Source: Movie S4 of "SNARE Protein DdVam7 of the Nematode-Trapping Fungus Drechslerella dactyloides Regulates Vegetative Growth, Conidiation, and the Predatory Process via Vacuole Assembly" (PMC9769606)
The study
D. dactyloides catches free-living nematodes with constricting rings, each made of three ring cells on two stalk cells. The authors delete, restore and truncate the gene DdVam7, a homologue of yeast Vam7, and examine growth, spore production, trap formation, trap action and vacuoles.

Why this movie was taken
It is part of the description of how a normal trap works, in the wild type with no gene deleted. It is a single-panel light-microscope view in transmitted light, centred on one constricting ring among hyphae. No fluorescent marker is described for it, and the colour tints do not report a specific molecule. In its inflation assays the paper triggers rings with 55 °C water, but the trigger used for this movie is not stated. No clock or scale bar is visible in the frames supplied, and the frame interval is not given.

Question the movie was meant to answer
When a wild-type ring is triggered, what changes in the shape and the interior of its ring cells, in what order, and how fast?

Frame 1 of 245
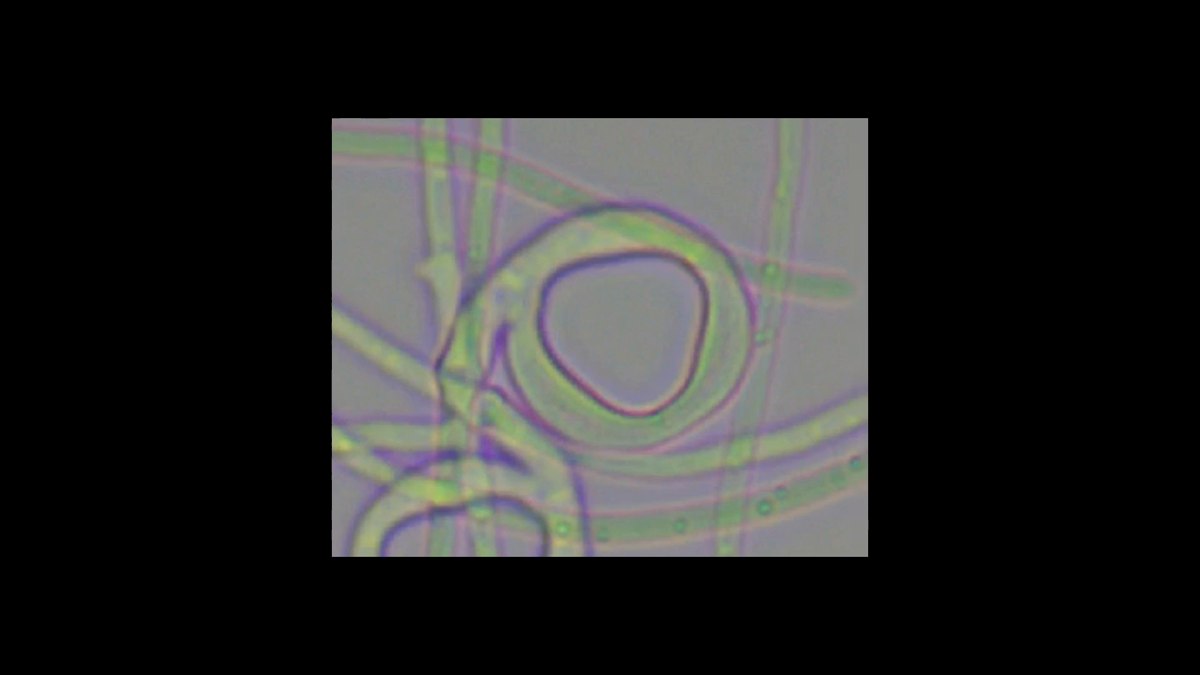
The wild-type trap is at rest: its curved ring cells remain slender and leave a wide, rounded-triangular opening through which a nematode could pass. The three ring cells join end to end into a closed loop, held on a short stalk that joins it to the hyphal network on the side where hyphae crowd together; the septa between them are hard to make out here. A second ring, partly in view beside the stalk region, also looks open.

In D. dactyloides generally, touch or heat makes the ring cells swell within 0.1 to 1 second, bulging inward until the lumen closes on the prey (PMC10651832). Earlier work proposes that G-proteins and calcium open water channels (PMC9322116), while the outer wall ruptures, the inner wall stretches and a membrane store on the lumen side lets the surface expand (PMC10651832). Yeast Vam7 acts in vacuole fusion (PMC11091695), so the study asks whether vacuoles take part; this normal trap provides the reference.

The ring cytoplasm looks fairly even, with faint mottling and no obvious large vacuole, although small compartments could go unresolved without a marker. The smooth, intact inner edge gives a baseline for judging whether inflation or internal reorganisation comes first.

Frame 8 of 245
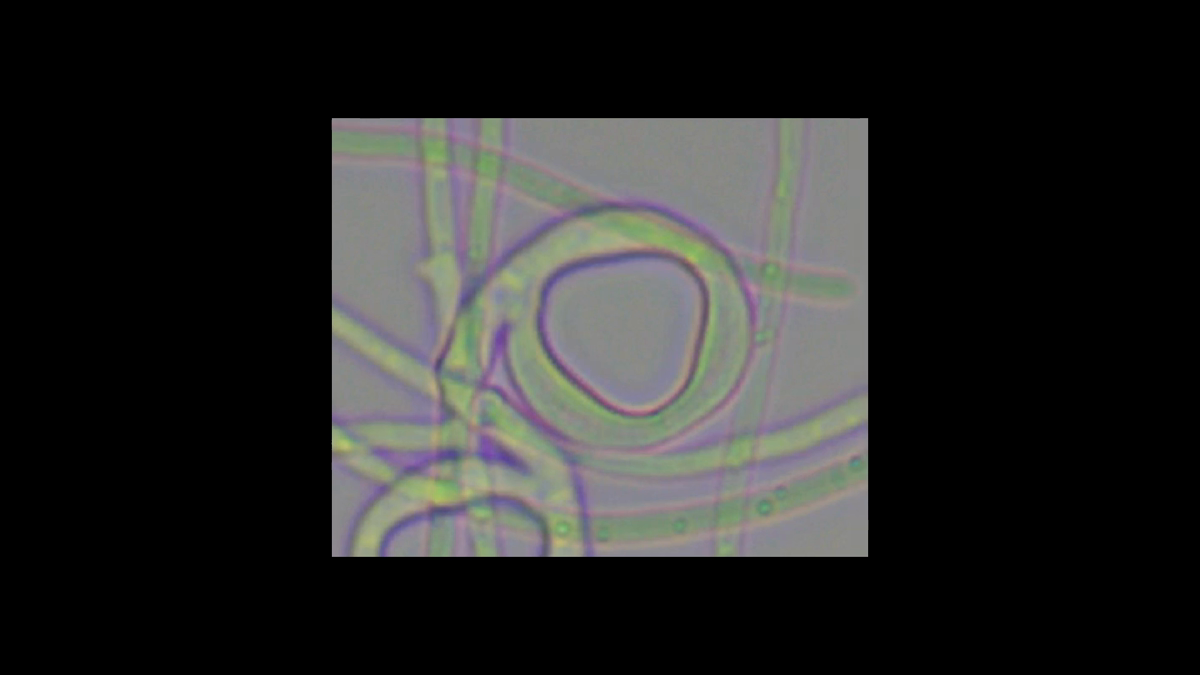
The ring is still shown at rest: none of its cells has begun to swell, the lumen keeps its rounded-triangular outline, and the neighbouring ring remains open. Frames 1 to 8 hold one and the same picture, down to its fine grain, so they amount to a single moment of the resting trap and not to a watched period of quiet.

That single view shows slender cells of even thickness and no large vacuole, which fits a trap held poised, with its wall and membrane stores probably already in place. It cannot show that no slow narrowing or vacuole remodelling comes before inflation, because nothing new was recorded after frame 1. Early signalling, such as a calcium rise, would be invisible in unlabelled cells in any case. The stretch therefore gives no measure of the delay between stimulus and response.

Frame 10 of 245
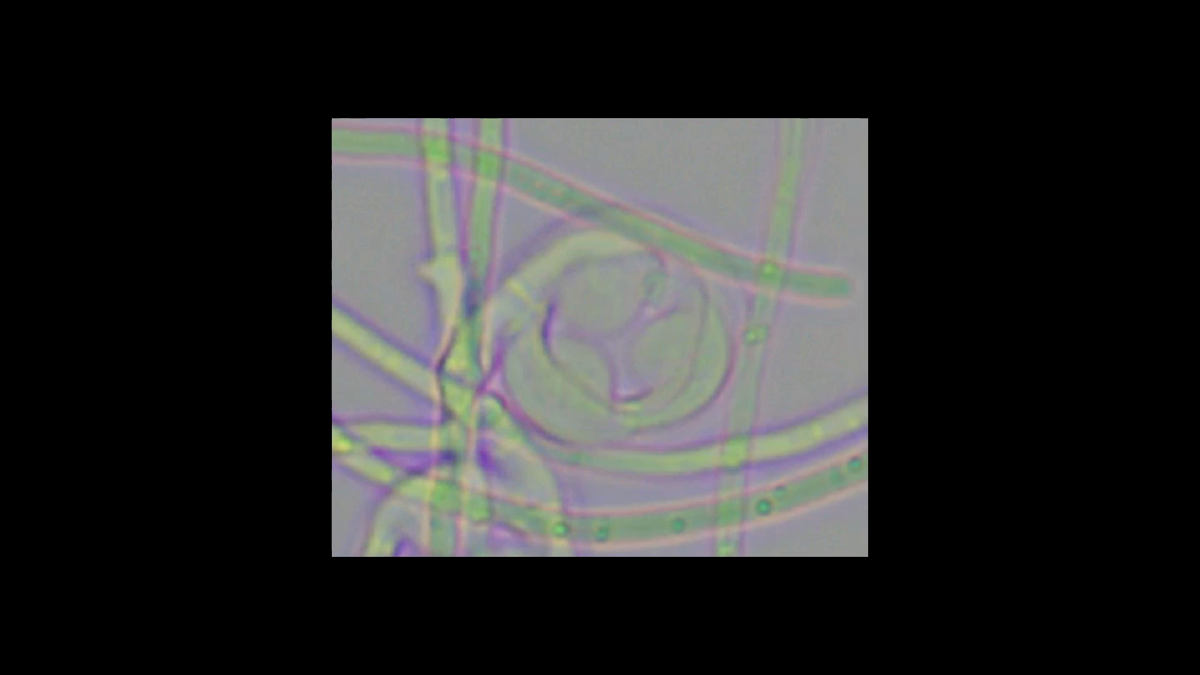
The trap has fired: all three ring cells have ballooned into the lumen between frames 9 and 10, leaving only a narrow three-armed gap where their rounded faces nearly meet. The septa now show at the corners, where the cells stay pinned and the gap persists. Growth is strongly inward; the outer contour does not bulge, and on the side far from the stalk it draws in by about a tenth of the ring's width.

A faint line still follows the former lumen edge, now crossed by the bulges. It lies almost exactly on the resting edge, although the nearby outer contour has moved inward, so it is probably a trace of the open ring left in the same picture. A rim of the outer wall, which ruptures on inflation in this species (PMC10651832), is the alternative. The pale, even bulges fit rapid water uptake diluting the cytoplasm, but no distinct large vacuole is resolved, so vacuole fusion is neither shown nor excluded.

The neighbouring ring's clear inner edge has also gone, and the whole view brightens by about a tenth as the focus shifts. If that ring fired too, a shared stimulus such as hot water is likelier than local touch.

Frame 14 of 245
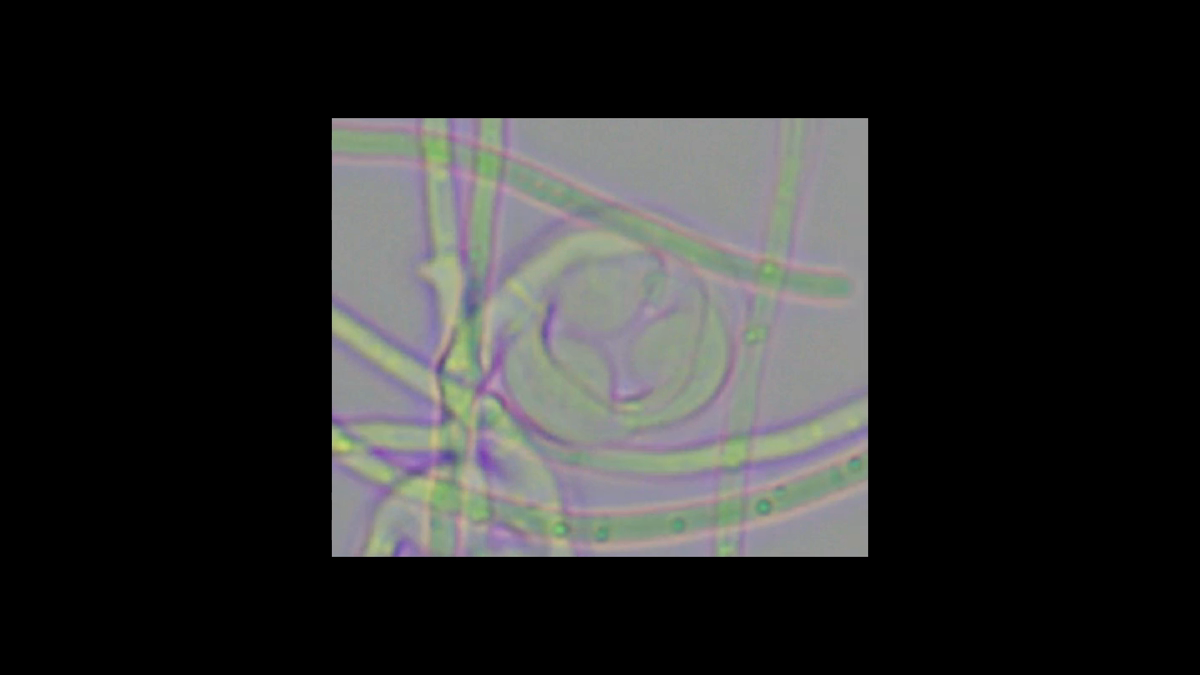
The ring cells show the same three bulges and the same three-armed gap, but frames 10 to 14 hold one and the same picture, down to its fine grain. The unchanged curvature is therefore no sign that swelling has stopped; nothing new was recorded. The cells may be at their limit, still expanding or between two steps.

What the picture does show is a trap most of the way to closure. Full contact has not been reached, because a central gap remains, and the septa hold the corners in place. Other work puts the inflation of these rings at 0.1 to 1 second (PMC10651832), so one picture could easily catch the cells part-way, with their inner walls and membrane reserve not yet fully stretched.

Inside, the cytoplasm is pale and even, with no large vacuole. Whether vacuole fusion begins at this stage cannot be judged from one unlabelled picture.

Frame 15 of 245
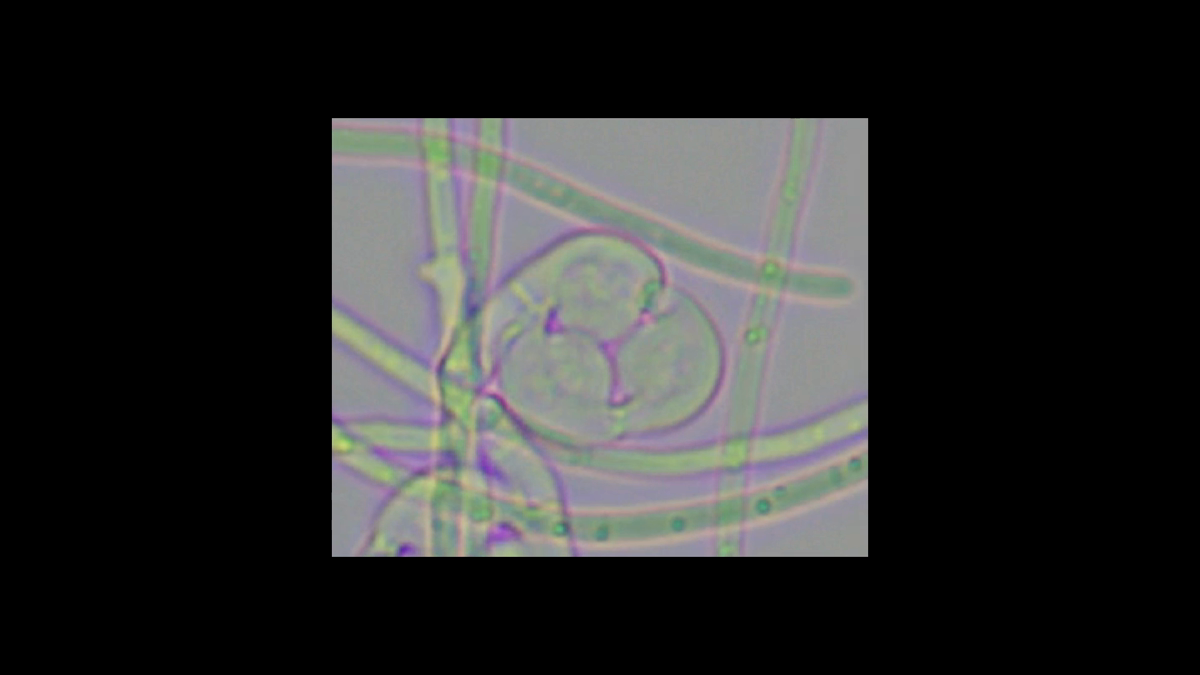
The ring cells have now almost sealed the lumen: in the next new picture, the three-armed gap shrinks to thin seams where neighbouring bulges press together, with small wedges left by the septa. Swelling was therefore unfinished at frame 10. Because only one picture separates the open ring from this state, the change may be one continuous swelling caught part-way, or a second step. A focus change may exaggerate it, since walls sharpen at the same time.

The outer contour draws in a little further, so expansion remains directed inward. The line along the former lumen edge has vanished, which supports reading it as a trace of the open ring, although a wall rim could also have gone out of focus.

The cytoplasm looks mottled again, perhaps from organelles or small vacuoles, but no single large vacuole is resolved. The neighbouring ring also has swollen-looking, sharply outlined cells with small gaps, strengthening the case for a shared stimulus.

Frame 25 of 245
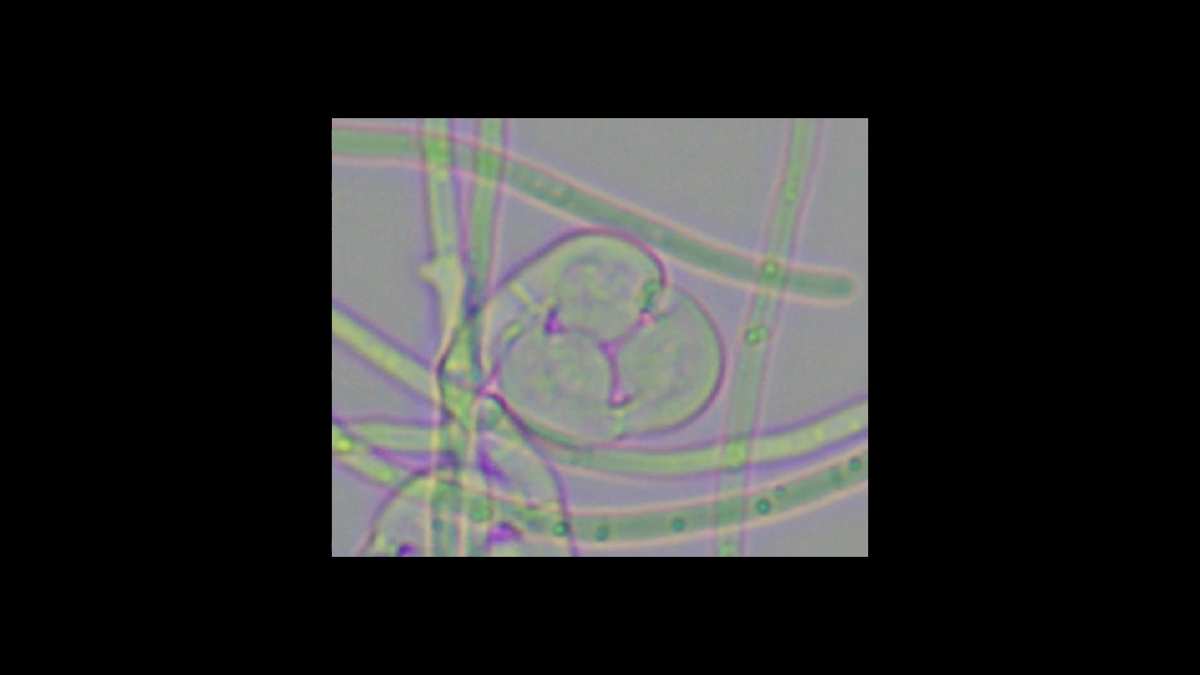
The ring cells are shown in the nearly closed shape of frame 15, but frames 15 to 25 repeat that one picture, so they carry no new information about the trap. The steady bulges, seams and septal wedges cannot be taken as lack of recoil, and the steady mottling cannot be taken as lack of vacuole fusion: anything happening in this time was simply not recorded.

The picture itself still says where the trap stands. Rounded faces pressed against each other fit cells under turgor, held at their septa, and in this species inflation is known to be irreversible (PMC10651832). The interior of each cell is finely mottled, which would fit many small vacuoles or organelles too small to outline, with no dominant compartment yet. How long the cells stay in this state is unknown.

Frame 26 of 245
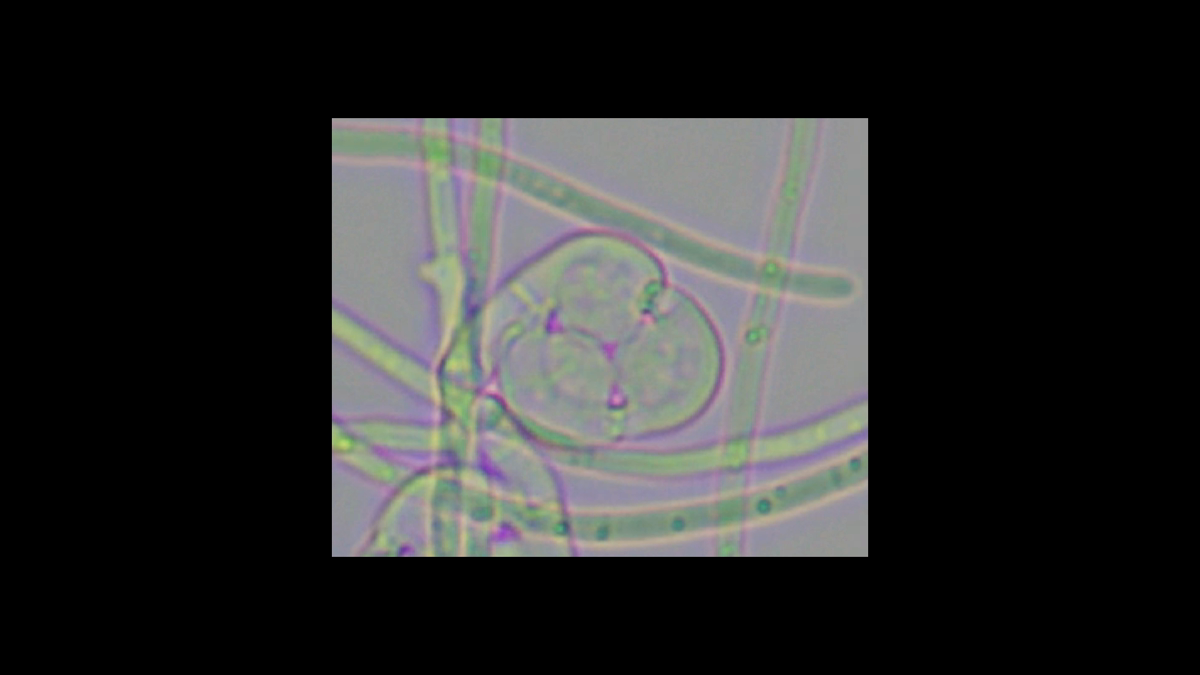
The ring cells press together further, so closure was not complete at frame 15. In the next new picture, the channel between the two cells nearest the lower septum pinches off, splitting the remaining lumen into a small central triangle and separate wedges at the septa. The outer contour barely changes, so the added contact comes from inward bulging, probably as turgor flattens the stretched walls against each other. A slight focus shift may exaggerate this.

A smaller tightening thus follows the main swelling. Since the preceding frames repeated one picture, this could be a slow tail or a quick final step; its true speed is unknown.

Inside, the cell beside the stalk shows a clearer curved boundary around its pale interior, with denser material along the outer wall. A large vacuole pushing cytoplasm outward could look like this, but so could the bulge's edge at another focal depth. No compartments are seen merging.

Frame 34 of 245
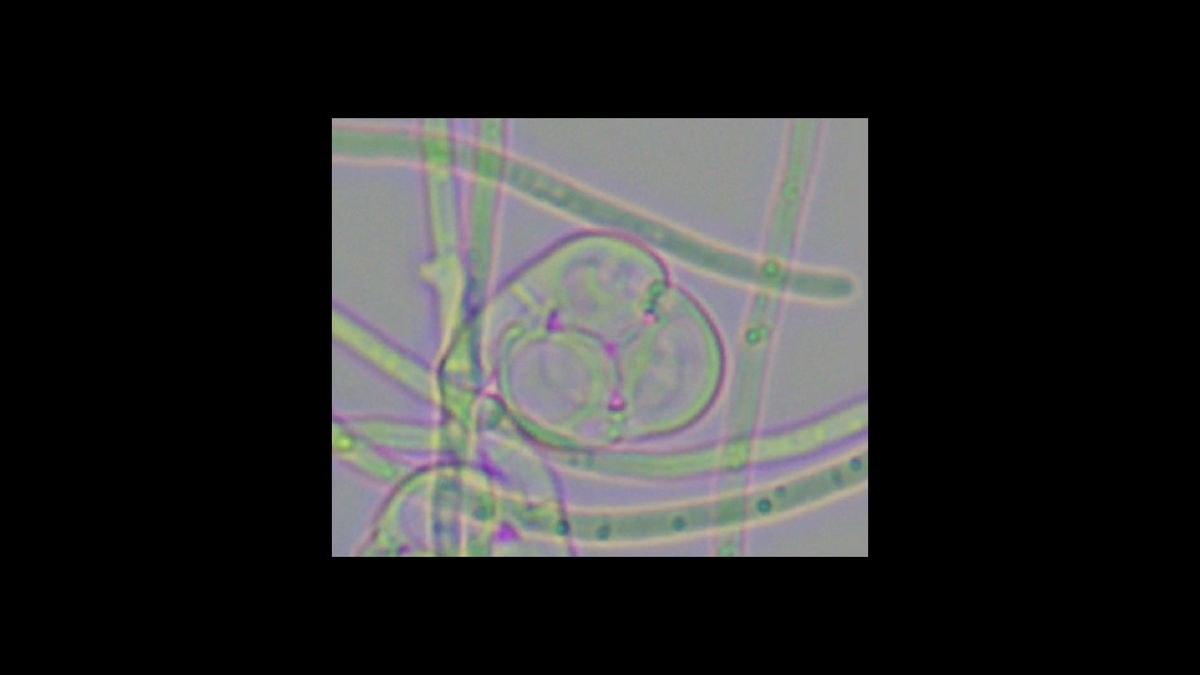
The ring cells now reorganise inside without growing any larger: large vacuole-like compartments replace the fine mottling. The cell beside the stalk goes furthest, with one big, smooth, round compartment that pushes the denser cytoplasm into a rim, and a smaller pale one near the lower septum. The cell across that septum has an oval compartment still holding internal texture, while the third shows only irregular, partly joined pale areas, so the three cells are not in step. The neighbouring ring also begins to outline a rounded compartment.

The outer contour and septa hold still, and the central gap shrinks only slightly, so visible vacuole growth follows the main swelling and does not drive it. Nearby hyphae keep nearly the same focus, which argues against an optical cause. Many small vacuoles probably fused, the step a Vam7 homologue would serve, though osmotic swelling of existing vacuoles could contribute and no individual merger is seen.

The whole change appears between frames 33 and 34, when a new picture replaces one held since frame 26. That marks when it was recorded, not how fast it ran.

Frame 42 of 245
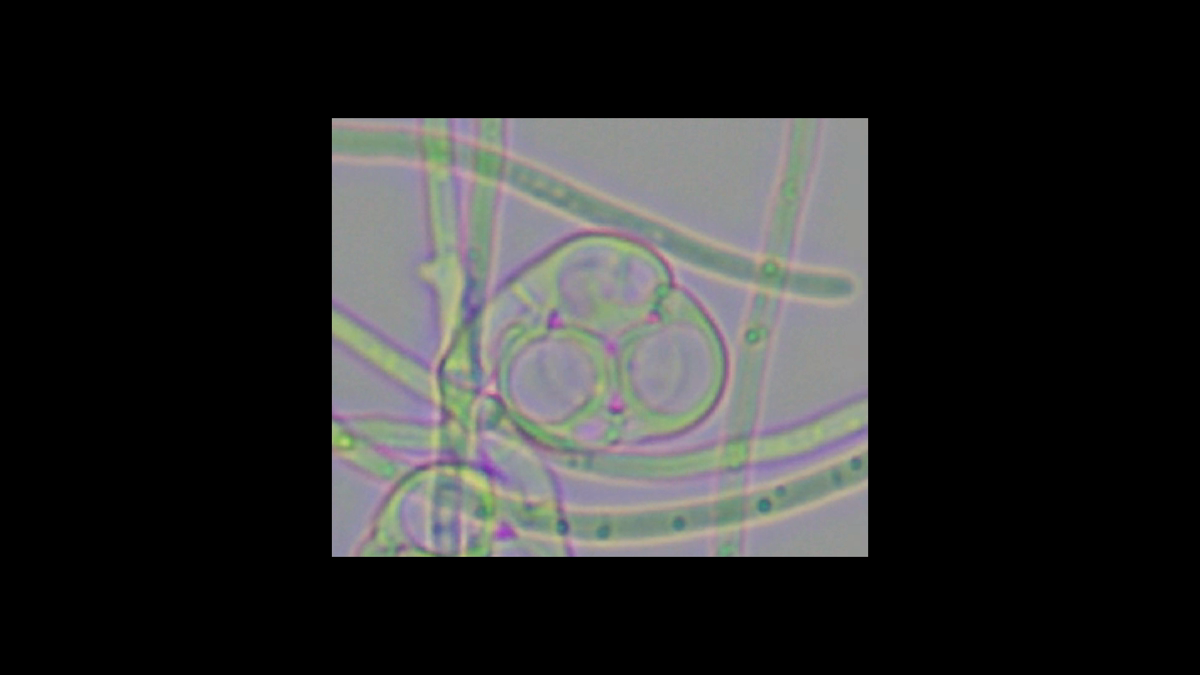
The ring cells continue to consolidate their vacuoles, and the second cell now catches up with the one beside the stalk. Across the lower septum, its textured oval compartment has become one large, smooth, round vacuole, with the cytoplasm squeezed into a rim. In the third cell the patchy pale areas have joined into a bigger, lobed compartment, still indented by cytoplasm from the lumen side, as expected of a fusion not yet finished.

Loss of internal partitions as the compartments round up supports vacuole fusion over swelling alone, although no single merger is caught. The small vacuole near the lower septum stays separate. In the neighbouring ring, the faintly outlined compartment becomes a sharply rimmed vacuole, so this is probably a general response to inflation.

The ring widens by about two percent on the second cell's side, so a little water may still enter. All of this appears between frames 41 and 42, when one held picture gives way to the next, so a gradual course could lie behind the jump.

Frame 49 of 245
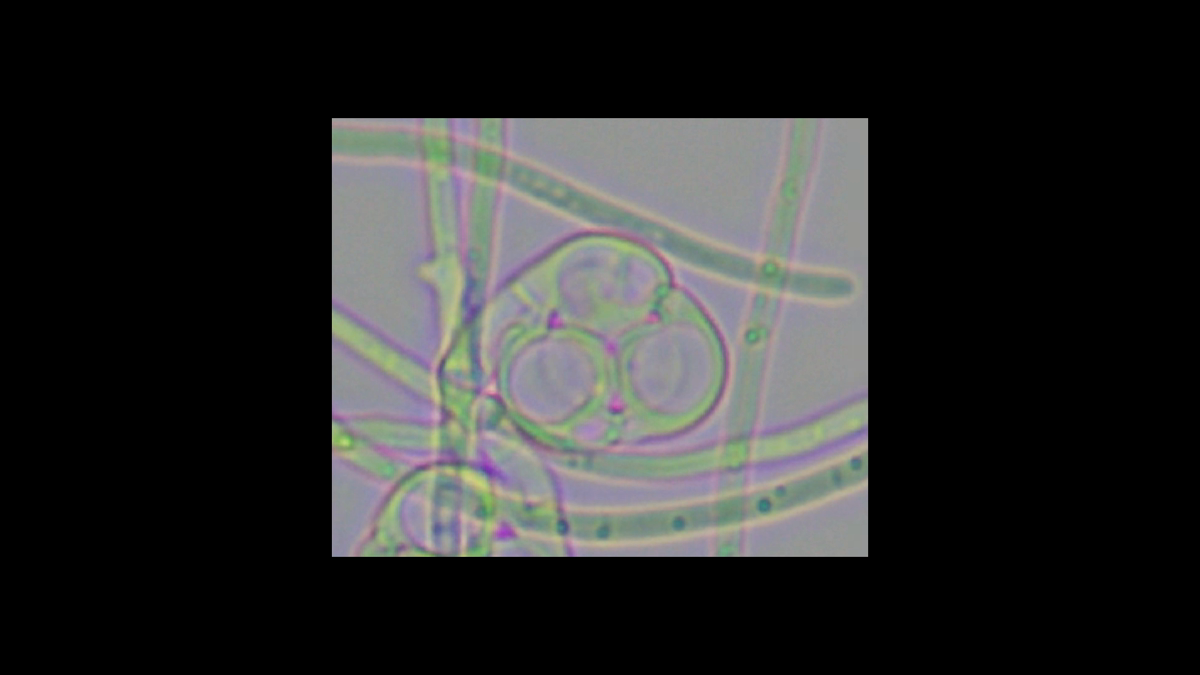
The ring cells are shown exactly as at frame 42, because these seven frame intervals repeat that one picture. The cell beside the stalk and the one across the lower septum each hold a single large round vacuole inside a cytoplasmic rim, the third cell's compartment is lobed and indented from the lumen side, and the small vacuole near the lower septum is separate.

The repeat means that neither a pause in fusion nor an end to water uptake can be read from this stretch. The third cell's lobed compartment is best taken as one snapshot of an unfinished consolidation: several vacuoles joined or pressed together, not yet rounded up. Its difference from the other two cells in the same picture is real, however, and shows that ring cells sharing one trap and one swelling need not remodel their vacuoles in step.

